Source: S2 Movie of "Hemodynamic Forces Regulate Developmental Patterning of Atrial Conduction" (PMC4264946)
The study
The authors optically map electrical activity in embryonic chick hearts at several stages of early atrial development, and ask how the routes and speed of conduction through the atrial muscle are set up.

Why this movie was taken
It is one of three descriptive movies, one per stage (HH Stages 18, 24 and 29); this one is HH Stage 24. It shows the superior surface of the atria of an unmanipulated White Leghorn chick embryo heart, stained with the voltage-sensitive dye Di-4-ANEPPS, with cytochalasin-D in the solution, at about 37.7 °C. The grey image is the heart; the coloured overlay (greenish pixels in the frames supplied) is the first derivative of the voltage signal (dV/dT), so it marks where membrane voltage is changing rapidly, not calcium or movement. Isolated coloured pixels may be noise. Single panel, labelled "dF", with a printed clock running from 0.00 to 14.70 ms; acquisition was at 0.3 ms intervals. No scale bar; left and right are not labelled.

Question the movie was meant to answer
Where does the signal first appear, in which direction and how fast does it travel across the atria, and how is it distributed over the surface as it travels?

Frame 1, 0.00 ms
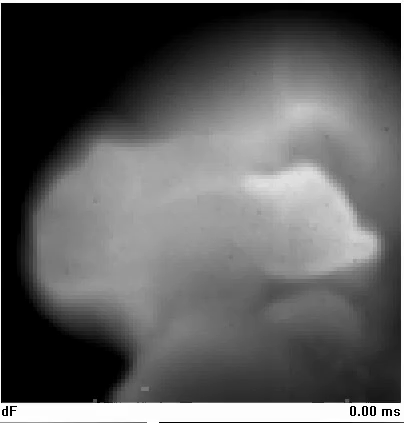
The atria of this HH Stage 24 heart are electrically quiet at the start of the clip, with no organised upstroke anywhere on their superior surface. The few marked pixels lie isolated at the lower border of the field, away from the main atrial wall, and are probably noise. Because dV/dT reports only fast voltage change, this quiet could mean resting muscle before a beat or, less likely at the start of such a clip, cells holding a plateau.

The tissue appears as a broad, rounded atrial lobe joined across a middle region to a smaller, angular one. The latter's brighter grey level reflects the background image, not activity. Which is the right atrium cannot be read from this frame.

In chick hearts of this age, pacemaker cells near the junction of sinus venosus and atrium normally start each beat. Depolarising current passes through gap junctions into neighbouring myocytes, whose inward currents regenerate the upstroke, and the wave then reaches the atrioventricular canal. Di-4-ANEPPS in the membranes reports that voltage, while cytochalasin-D disrupts actin to suppress contraction and so limit motion artefact.

The recording will test whether excitation spreads as an even front or favours particular muscle routes between the lobes.

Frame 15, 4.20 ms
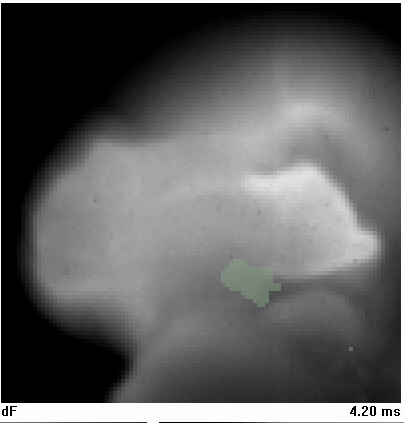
The atria have begun a beat: myocytes at the lower edge of the middle region, in the notch beside the smaller lobe, are firing their upstrokes. A few neighbouring pixels there cross the dV/dT threshold by 3.60 ms, and by 4.20 ms they have become one continuous patch several times larger. Coherent growth from one focus rules out noise, and supports resting muscle rather than a plateau during the earlier quiet.

The patch has grown further toward the middle region and up onto the atrial wall than in the opposite direction, while both lobes remain mostly unexcited. Gap-junction current is probably bringing neighbours to threshold, where their own inward current takes over.

The site probably lies near the sinus venosus junction, making the smaller lobe a candidate right atrium. It may be a surface breakthrough rather than the pacemaker, whose slow depolarisation dV/dT would miss. Such arrival from deeper muscle could also exaggerate the apparent surface speed.

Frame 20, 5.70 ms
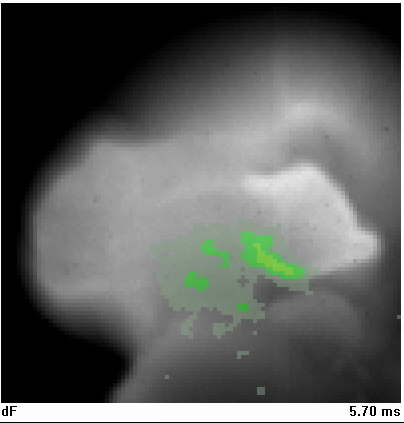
The wave now spreads both ways from its focus, and the earliest myocytes are finishing their upstrokes. Strong dV/dT first fills the centre of the patch, peaks there as a compact core near 5.10 ms, then breaks up as its edges move outward. By 5.70 ms a gap has opened at the notch where activity began; those cells are probably near their action potential peak, since repolarisation would be far slower.

The leading edge has advanced about twice as far across the middle region, toward the larger lobe, as toward the smaller lobe, supporting the earlier directional bias. Yet the steepest signal is a narrow band at the smaller lobe's base, while the other side shows mostly weak signal with a few scattered steep spots. Myocytes in that band may fire more synchronously or carry larger inward current, though brighter dye fluorescence there could inflate dF.

Both lobes' outer parts remain unexcited. Ragged strands below the patch are too faint to call a route.

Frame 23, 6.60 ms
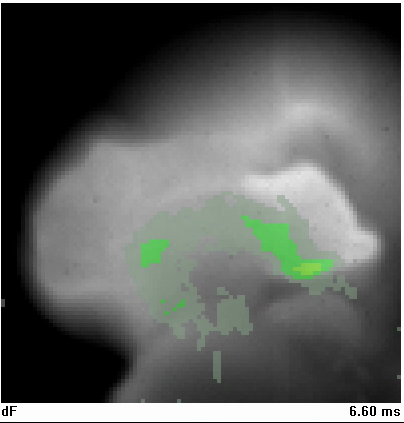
The wave has become an expanding arch: myocytes around the origin have finished their upstrokes, and resting muscle beyond them is now firing. The quiet zone has spread from the notch across the lower middle region. The cells behind the front are probably depolarised and refractory, so the wave only moves outward.

The front moved similar distances toward the larger lobe, up the middle region and into the smaller lobe's base. The bias toward the larger lobe is therefore an early lead, not a speed advantage still growing, although wall curvature limits this comparison.

The steep upstroke band travels with the front into the smaller lobe and lengthens along it, while its strongest core shrinks despite entering brighter tissue. That weakens dye brightness as the explanation. Toward the larger lobe, scattered strong spots have given way to one cluster near the front, perhaps more synchronous firing.

A weak patch below the middle region lingers, possibly slower or deeper muscle. The detached strand remains uncertain.

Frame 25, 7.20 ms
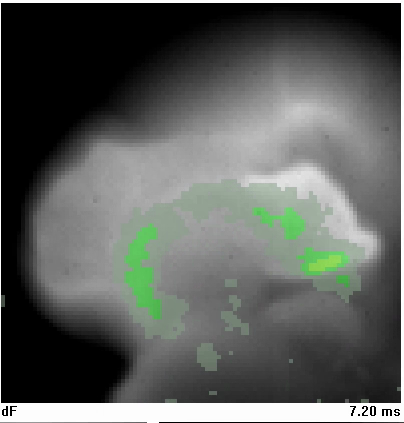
The wave is separating into two vigorous arms, one entering each lobe, linked by a weaker bridge over the middle region. Toward the larger lobe, the cluster of steep upstrokes has lengthened along the front into a continuous curved band. Grey level there is fairly even, so staining alone is an unlikely cause. As the front broadens, each firing myocyte probably drives fewer resting neighbours, sharpening upstrokes; regional differences in inward current could do the same.

Muscle of the smaller lobe is recruited faster in projection: its front advances roughly twice as far as the larger lobe's, leaving mainly its outer margin and tip unexcited. Curvature or brighter dye could exaggerate this. The steep band has split, and its core has regrown near the tip, so I was too quick to discount dye brightness.

Behind the bridge, cells finish upstrokes faster than new ones start, thinning it. The lower patch is breaking up. A detached patch persists below it, making pure noise less likely, though its source is unclear.

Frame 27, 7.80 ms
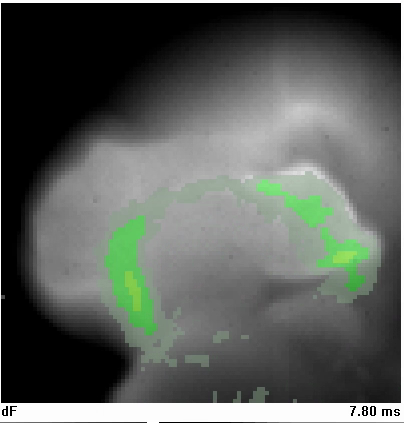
Excitation is now carried mainly by the two arms, while the bridge between them is fading. In the larger lobe, the band of steep upstrokes moves outward, widens, and gains its own strongest core. This core lies in tissue no brighter than its surroundings, so dye brightness alone cannot explain it. Those myocytes probably fire more synchronously or carry larger inward current.

In the smaller lobe, the separate steep patches join into a nearly continuous band from its upper border to its tip, with only a thin outer rim still unexcited. Dimmer tissue just beneath its lower border fires in step, with its own steep spot, so the wave probably also wraps onto the lobe's underside. The two fronts now advance by similar distances, so the smaller lobe's earlier faster recruitment has not lasted, perhaps because its wall curves away near the margin.

The bridge's front barely advances as its rear closes in. It runs along a faint ridge, so the atrial wall may end or turn away there, although slow conduction remains possible.

The larger lobe's wave also reaches weakly into the tissue below. That tissue lies on the side where the beat began, so venous muscle is at least as likely as the atrioventricular canal. The detached patches there keep changing shape and place, giving no clear route.

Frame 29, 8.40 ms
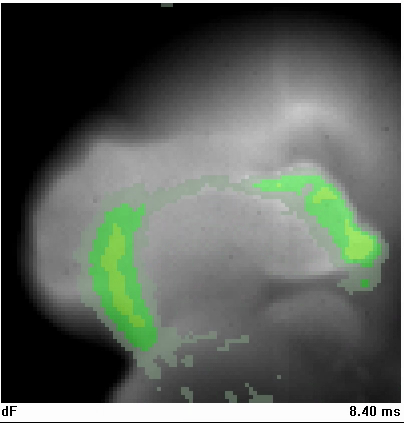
The wave is completing its sweep of the smaller lobe while still crossing the larger one. In the smaller lobe, myocytes along the upper border and out to the tip now fire steep upstrokes, cells nearer the origin fall quiet, and the strongest core enlarges at the tip. Where muscle ends, a front has no resting neighbours left to drive, so less current drains away and upstrokes can sharpen. Bright dye or an edge-on wall could add to this.

In the larger lobe, the steep band keeps advancing, widens, and reaches the lower margin, while its core extends along most of its length. Many myocytes along the front now share the rapid upstroke, although nearly half of the lobe, on its outer side, remains at rest.

The bridge persists as a thin strip that no longer moves, as expected if the atrial wall ends or turns away along the ridge; slow conduction is less likely but not excluded. Weak signal at the larger lobe's lower end has extended a little farther into the tissue below, staying joined to the steep band. This could be spread into muscle there or blurred light from the lobe.

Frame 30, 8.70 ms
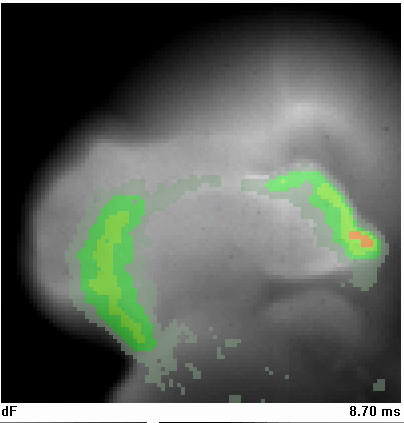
The wave has nearly run out of resting muscle in the smaller lobe, and its tip now fires the steepest upstrokes yet seen. The tip's outer limit has not moved while its core crosses into a higher dV/dT class, and strong upstrokes now line the outer border as cells on the inner side fall quiet. A peak once the front has stopped fits the boundary effect suggested earlier: with no cells left to drive, inward current charges the local membrane faster. Bright dye at the tip could still inflate it.

The larger lobe keeps conducting outward. Its front bulges, the middle advancing clearly while the lower end stays pinned near the margin, where muscle probably curves away or conducts more slowly. The steep core also widens, so more myocytes there share the fast upstroke.

The bridge has parted on the side nearer the smaller lobe, so it is now dying out, though its signal sits near threshold. Weak signal below the larger lobe extends slightly farther into a narrow stalk of tissue while staying joined to the band's lower end. That continuity argues for spread or blurred light rather than noise.

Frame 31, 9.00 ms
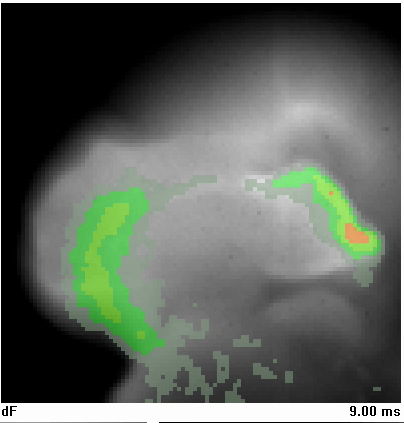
The larger lobe is now the main place where resting muscle is still being recruited. Its steep band advances outward along the middle and upper front, while its lower end stays near the margin. There the strongest upstrokes have dwindled to one isolated spot. Those myocytes may be losing current into the tissue below, though poorer focus or dimmer dye could look the same.

That tissue now carries a larger, more continuous patch of weak dV/dT, joined to the band's lower end and reaching the edge of the field. Since 7.80 ms its far end has lengthened by roughly a tenth of the atrial width, about as fast as the front crosses the lobe. That pace fits ordinary atrial or venous muscle better than the normally slow atrioventricular canal, but blurred signal from deeper muscle is also possible, and its ragged edges lie near threshold.

In the smaller lobe, the tip's steepest core enlarges slightly without moving outward, and inner cells keep falling quiet. This supports a finished sweep, with the last border myocytes at peak upstroke. The bridge stays parted and thins further.

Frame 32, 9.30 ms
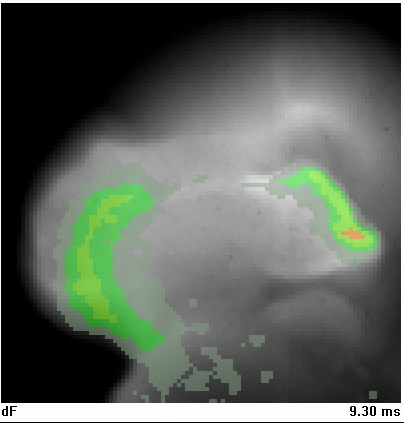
The smaller lobe is past its peak while the larger lobe is still recruiting muscle. At the smaller lobe's tip, the steepest core shrinks in place and the isolated steep spot along the border disappears, so the last border myocytes are probably slowing as they near peak voltage. This supports a finished sweep there, and the bridge dwindles to scraps.

In the larger lobe, the front moves outward and upward again, leaving a narrowing resting rim, while its lower end stays pinned and loses its last steep spot. The steep core thins along its upper half. Behind it, the tail of weak dV/dT widens because strong upstrokes end faster than weak ones. Those cells may have a slow final upstroke, or deeper muscle firing later may add blurred signal.

The tail now merges with a more solid patch in the tissue below. This continuity argues against noise and favours spread into muscle there, or blurred light from it. The patch already reaches the edge of the field, so its front can no longer be followed. It lies on the side where the beat began and may be venous muscle; nothing identifies it as the atrioventricular canal.

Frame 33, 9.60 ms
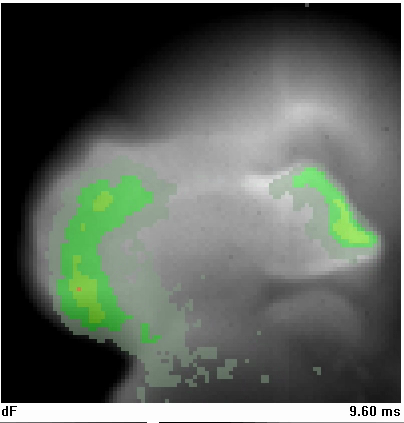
The larger lobe's wave is losing its uniform steep front as it nears the outer wall, while the smaller lobe winds down. The larger lobe's band still creeps outward, but its core of fastest upstrokes breaks up: most of the middle slows, leaving a small upper patch and a stronger lower outer one. The latter sits where the front nears the margin, so it may be an early boundary effect like that at the smaller lobe's tip, though its single pixel in the top dV/dT class could be noise.

Toward the tissue below, the band's lower end retracts to a detached remnant, so those myocytes are probably nearing peak voltage. The weak patch beyond becomes perforated and loses about 30% of its area. Its decline just after the neighbouring lobe wall is what muscle recruited by the same wave, or light blurred from it, would show.

At the smaller lobe's tip, the top-class core disappears without any outward movement and the bridge's last scraps vanish, supporting a completed sweep there.

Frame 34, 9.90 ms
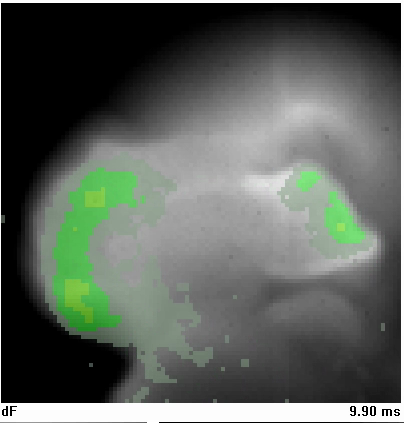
The wave is now carried mainly by the larger lobe, while the smaller lobe's last upstrokes die out. In the smaller lobe, the steep border band breaks in two, its core falls to a single spot, and the extreme tip drops below threshold while weak signal persists on its inner side. Signal shrinking from both sides suggests the last myocytes are nearing peak voltage together, not passing on a front.

The larger lobe still recruits its outer rim: the steep band moves outward and narrows, and a quiet area opens behind it as cells finish their upstrokes. The lower outer core shrinks and loses its top-class pixel instead of strengthening at the margin, so my early boundary effect there loses support.

Toward the tissue below, the detached steep remnant vanishes and the weak patch thins into strands without advancing. The weak tail above it lingers, again fitting a slow final upstroke or blurred deeper signal.

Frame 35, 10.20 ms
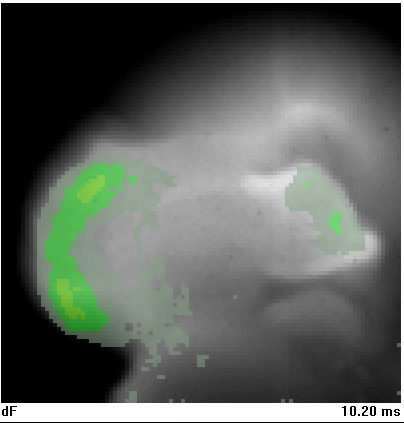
The larger lobe now carries almost all the steep excitation, as its wave closes on the outer wall. The steep band moves outward while its inner edge follows faster, so it narrows: upstrokes are ending faster than new ones start. Its weak leading rim advances less and thins, probably because little resting muscle remains or the wall curves away. Both strong cores travel outward with the band, and the upper one lengthens along it, as expected of a travelling front rather than fixed hot spots.

The quiet area behind the band enlarges, yet weak signal persists on its inner side, nearer the origin. A uniformly slow final upstroke should fade there first, so regional differences or blurred deeper muscle now seem likelier.

In the smaller lobe, steep upstrokes drop to small spots within weak signal, so its last myocytes are probably nearing peak voltage. The patch below the larger lobe fragments further, so depolarisation there is probably ending too.

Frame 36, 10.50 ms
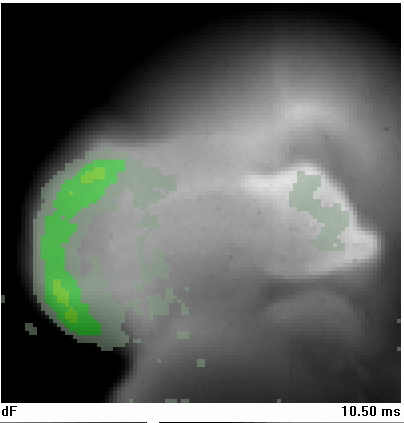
The smaller lobe has finished its steep upstrokes, leaving the larger lobe's outer wall as the only site of vigorous excitation. In the smaller lobe, weak dV/dT contracts to a strip as both its border and inner side fall quiet. Since the border muscle stops before the strip just inside it, no front is still travelling outward; those border cells probably finished sharp upstrokes quickly, while the strip completes slower ones.

In the larger lobe, the steep band shifts outward, but by only about a pixel or two, and its weak leading rim now reaches the visible edge of the wall. Little resting muscle remains in view, although a wall curving away would also shorten the apparent step. Both strong cores move with the band and shrink, so no boundary sharpening has appeared here yet.

Behind it, the quiet area widens and the lingering weak signal splits into islands. Signal in the tissue below almost vanishes. It rose and fell just behind the neighbouring lobe wall, where almost nothing was marked before the beat, so the larger patch was muscle activity or blurred light rather than noise.

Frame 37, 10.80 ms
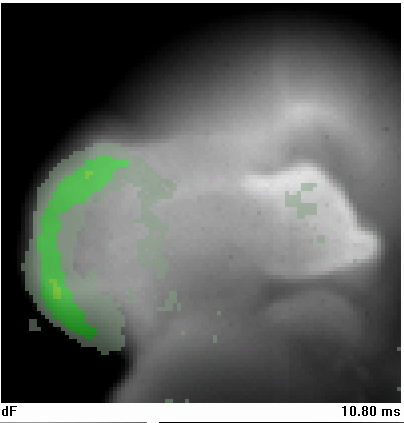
The larger lobe's outer wall is completing its recruitment, and the wave there is losing strength. The steep band moves outward by about a pixel at most while its inner edge follows faster, so it thins along its middle and lower parts. Both cores shrink to spots, so the outer myocytes show no boundary sharpening like that at the smaller lobe's tip. The weak leading rim still extends a few pixels into the dim edge, so I called the visible limit too early; muscle curving out of view is probably still firing, though scattered light could widen the rim.

Behind the band, the weak islands rejoin into a strip that stays in place as the front moves on, so their splitting was threshold flicker. A fixed strip suggests slower local depolarisation or blurred deeper muscle.

In the smaller lobe, only inner scraps remain, supporting the view that its border finished first. Tissue below shows only specks, so its depolarisation has ended or fallen below threshold.

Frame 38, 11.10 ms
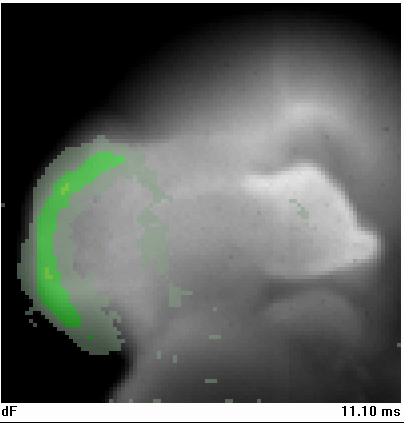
The larger lobe's outer wall is still firing, but fewer myocytes share the fast upstroke. The steep band's outer edge moves about one pixel or less, while its inner edge follows faster. Thinning is now greatest along the upper half, which had stayed broad, so cells there are finishing their upstrokes. The band's lower end draws back toward the outer wall, leaving one isolated steep spot in weak signal.

Both strong cores shift along the band toward its middle, one from above and one from below. The mid-outer wall may be among the last muscle to fire, but each core is only a few pixels and could be threshold flicker. The weak rim spreads slightly farther into the dim edge, consistent with muscle curving out of view or scattered light.

The inner strip thins at its upper end but otherwise stays put, again suggesting slow local depolarisation or deeper muscle. The smaller lobe is almost silent, and the tissue below still shows only scattered specks.

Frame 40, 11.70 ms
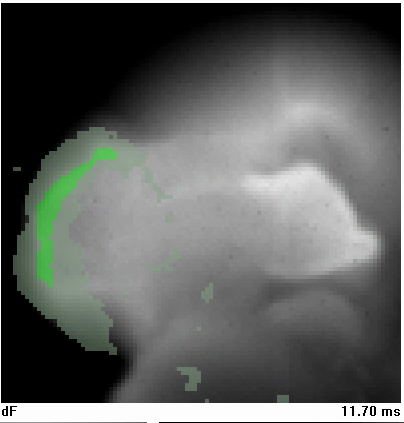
The larger lobe's outer wall is ending its upstroke more by fading in place than by passing on a front. Along its middle and lower parts, the steep band's outer edge has stopped while its inner edge closes in. Only the upper part still shifts outward, by about a pixel. The band's lower end first narrows, then drops to weak dV/dT, so myocytes there are probably slowing as they near peak voltage. Both top-class cores vanish rather than meet, so the convergence I suggested was probably flicker; the mid-outer wall still keeps steep signal longer than the lower end.

The weak rim creeps a few more pixels into the nearly dark edge, where muscle curving out of view or scattered light remain equally possible. Behind the lower half of the band, weak signal widens slightly back toward the interior, which simple fading would not predict.

The inner strip breaks into remnants without travelling, consistent with slow local depolarisation or deeper activity ending. The smaller lobe is silent. Small, isolated clusters in the tissue below change shape without forming a front and are probably noise.

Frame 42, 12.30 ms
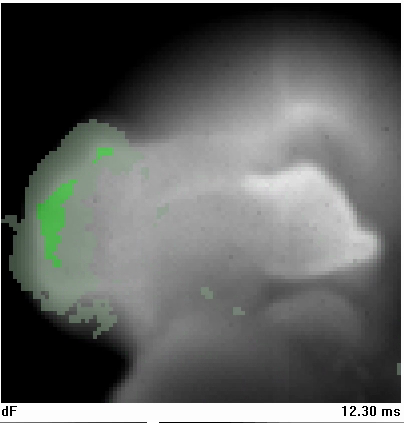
The larger lobe's outer wall is finishing its sweep, but activity there now shifts inward rather than fading in place. The steep band breaks into a small upper spot and a mid-outer remnant, as myocytes between them and at the lower end slow. The remnant's lower outer edge retreats while its inner edge moves back a pixel or two, so my fade-in-place reading no longer fits the middle of the wall.

Weak dV/dT also spreads steadily inward, reoccupying part of the quiet area behind the front. Those cells fired only milliseconds ago and should be refractory, so a reflected wave in the same muscle is unlikely. More probably, excitation has rounded the lobe's edge and is returning along its underside, seen as blurred light through the thin wall. A slow late phase of the upstroke is an alternative.

Along the lower margin the weak patch breaks up, and the older inner strip almost disappears. Only specks remain in the tissue below.

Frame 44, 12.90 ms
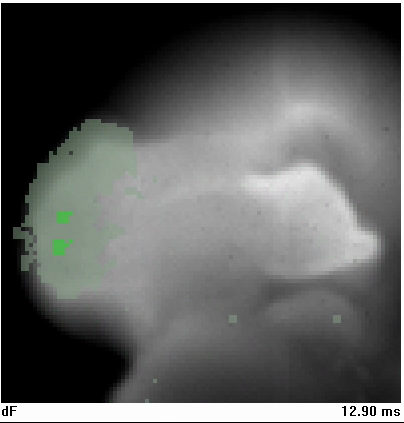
Muscle at the larger lobe's outer wall is finishing its upstroke, while weaker depolarisation continues to shift back toward the lobe's interior. The upper steep spot disappears. The mid-outer remnant first shortens and then splits into two small spots, displaced inward by about two pixels, so few myocytes still fire fast. The weak rim retreats by several pixels along the lower outer wall, and the patch at the lower margin is lost, but the upper outer border hardly moves.

The inner edge creeps a few pixels farther over muscle that had already fallen quiet, mainly in its upper and lower parts. A slow late phase of the same upstroke should end first nearest the origin, so this pattern weakens that alternative. It fits excitation returning along the lobe's underside, blurred through the thin wall, although the underside itself is not visible and the ragged edge lies near threshold.

The tissue below shows only isolated specks, probably noise.

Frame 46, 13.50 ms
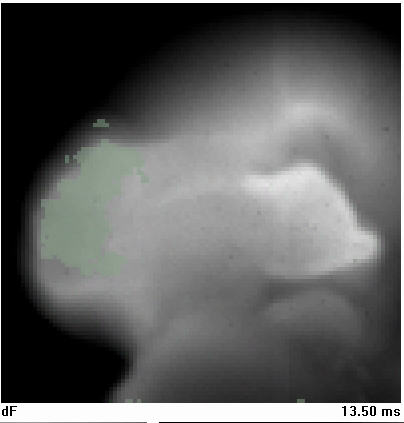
The larger lobe has ended its fast upstrokes, leaving weak depolarisation that is now dying away from the outer wall inward. Both small steep spots are gone by 13.20 ms. The upper outer border, which had barely moved before, becomes perforated and then falls quiet, and the lower outer wall and lower margin also retreat by several pixels. Outer myocytes are probably nearing peak voltage, since this is too early for repolarisation.

The inner edge gains about two or three pixels in its upper and lower parts, mostly by 13.20 ms, then nearly stalls. An outer edge closing in behind a slightly advanced inner one still fits excitation returning along the underside, seen as blurred light. The stall weakens the case for continued travel, however: deeper light may be slipping below threshold, and dim rim muscle would drop out first even if everything faded together.

The smaller lobe, middle region and tissue below are otherwise quiet, with no sign of a second wave.

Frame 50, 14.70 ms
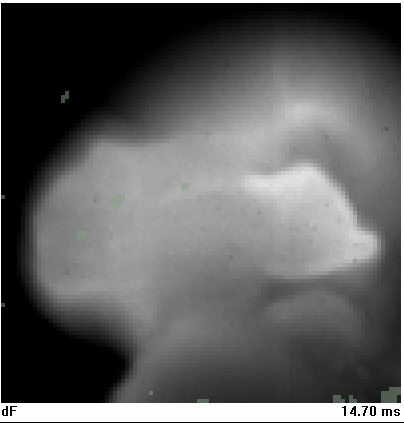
The atria have finished this beat's activation: the larger lobe's last weak depolarisation dies out, leaving only specks by 14.70 ms. Its myocytes are probably near peak voltage or on the plateau, since dV/dT goes quiet whether cells are depolarised or at rest.

The outer side of the patch keeps retreating inward, while the inner edge creeps only slightly farther until about 14.10 ms, then breaks up. The signal's centre therefore still shifts inward as it fades. Since about 12 ms, muscle that had been quiet for nearly 2 ms has been marked again in order from the outer wall inward. This still favours excitation returning along the underside, seen as blurred light, although deeper muscle finishing last remains possible. Dim rim tissue alone cannot explain it, because brighter upper muscle falls quiet before the greyer interior.

A tiny spot toward the middle region lasts three frames but forms no front. Clusters also grow in the dim lower corner, but with specks appearing off the tissue they are probably noise.

Overall, one focus excited both lobes: the smaller lobe's tip within about 4.5 ms and the larger lobe's visible wall within about 7 ms, with weak signal lasting 11 ms in all. Without a scale bar, physical speed cannot be calculated.

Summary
In the chick atrium, pacemaker cells normally trigger a wave that passes through gap junctions, each myocyte's inward current helping bring its neighbours to threshold. By this age those cells lie in the sinus venosus wall and right inflow (PMC8068396). Here the atria were quiet until about 3.60 ms, when a coherent focus appeared at the notch beside the smaller lobe, probably the right atrium. By 6.60 ms the wave was an expanding arch with finished upstrokes behind it. By 7.20–7.80 ms, two vigorous arms were entering the lobes, joined by a weak bridge that parted at 8.70 ms. The smaller lobe was swept to its tip by about 8.1–8.4 ms, and its fast upstrokes ended by 10.50 ms. The larger lobe's front reached its visible outer wall around 10.5–11.1 ms. Weak signal then moved back toward that lobe's interior (about 12.0–13.5 ms) and died away by 14.70 ms. A weak patch also spread into tissue below the larger lobe (7.8–9.3 ms); it may be venous muscle, and spread to the atrioventricular canal was never shown. Quiet afterwards probably means depolarised cells, since dV/dT cannot show the plateau.

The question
The movie answers this partly. Activity starts at the notch (3.60–4.20 ms) and diverges into both lobes (5.70–7.80 ms), although the focus could be a breakthrough from deeper muscle. Without a scale bar, speed is only relative. From 4.2 to 5.7 ms the front crossed about 13% of the atrial width per ms toward the larger lobe and 6% toward the smaller; from 5.7 to 7.5 ms the rates were 8% and 10%. The smaller lobe therefore finishes first mainly because it is nearer the origin. Curved fronts sweep both lobes, with steep upstrokes concentrated in bands that mostly travel with them (7.80, 9.60, 11.10 ms). I see no fixed fast track, but one beat, wall curvature and blurred depth cannot exclude one.

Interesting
1. Upstrokes at the smaller lobe's tip were strongest after its outer limit stopped moving (8.70–9.00 ms), but the larger lobe's outer wall showed no such sharpening. The tip may be a dead end where less current drains into resting neighbours, or have richer sodium current. Bright dye may add to this, since the core sits in some of the brightest muscle, though most equally bright muscle there never fired as steeply. Optical upstrokes also steepen with faster conduction (PMC6798176, mouse ventricle). Moderate confidence in the difference, low in its cause; normalise dF to dye brightness, and pace from the tip.

2. Late in the beat, larger-lobe muscle that had been quiet for nearly 2 ms was marked again, from the outer wall inward (12.0–13.5 ms). Refractory muscle should not refire so soon, so excitation may have rounded the lobe and returned along its underside, seen through a thin wall; deeper muscle firing late is an alternative. Moderate confidence in the movement, low in its cause; image the underside, or compare single-pixel traces with microelectrodes.

3. The bridge stopped along a faint ridge from 7.80 ms, and tissue beyond it never fired in this clip. The HH29 movie's bridge also stops beside the great vessels, so the atrial wall probably ends or turns away there. Moderate confidence; map a tilted heart, and stain for myosin.

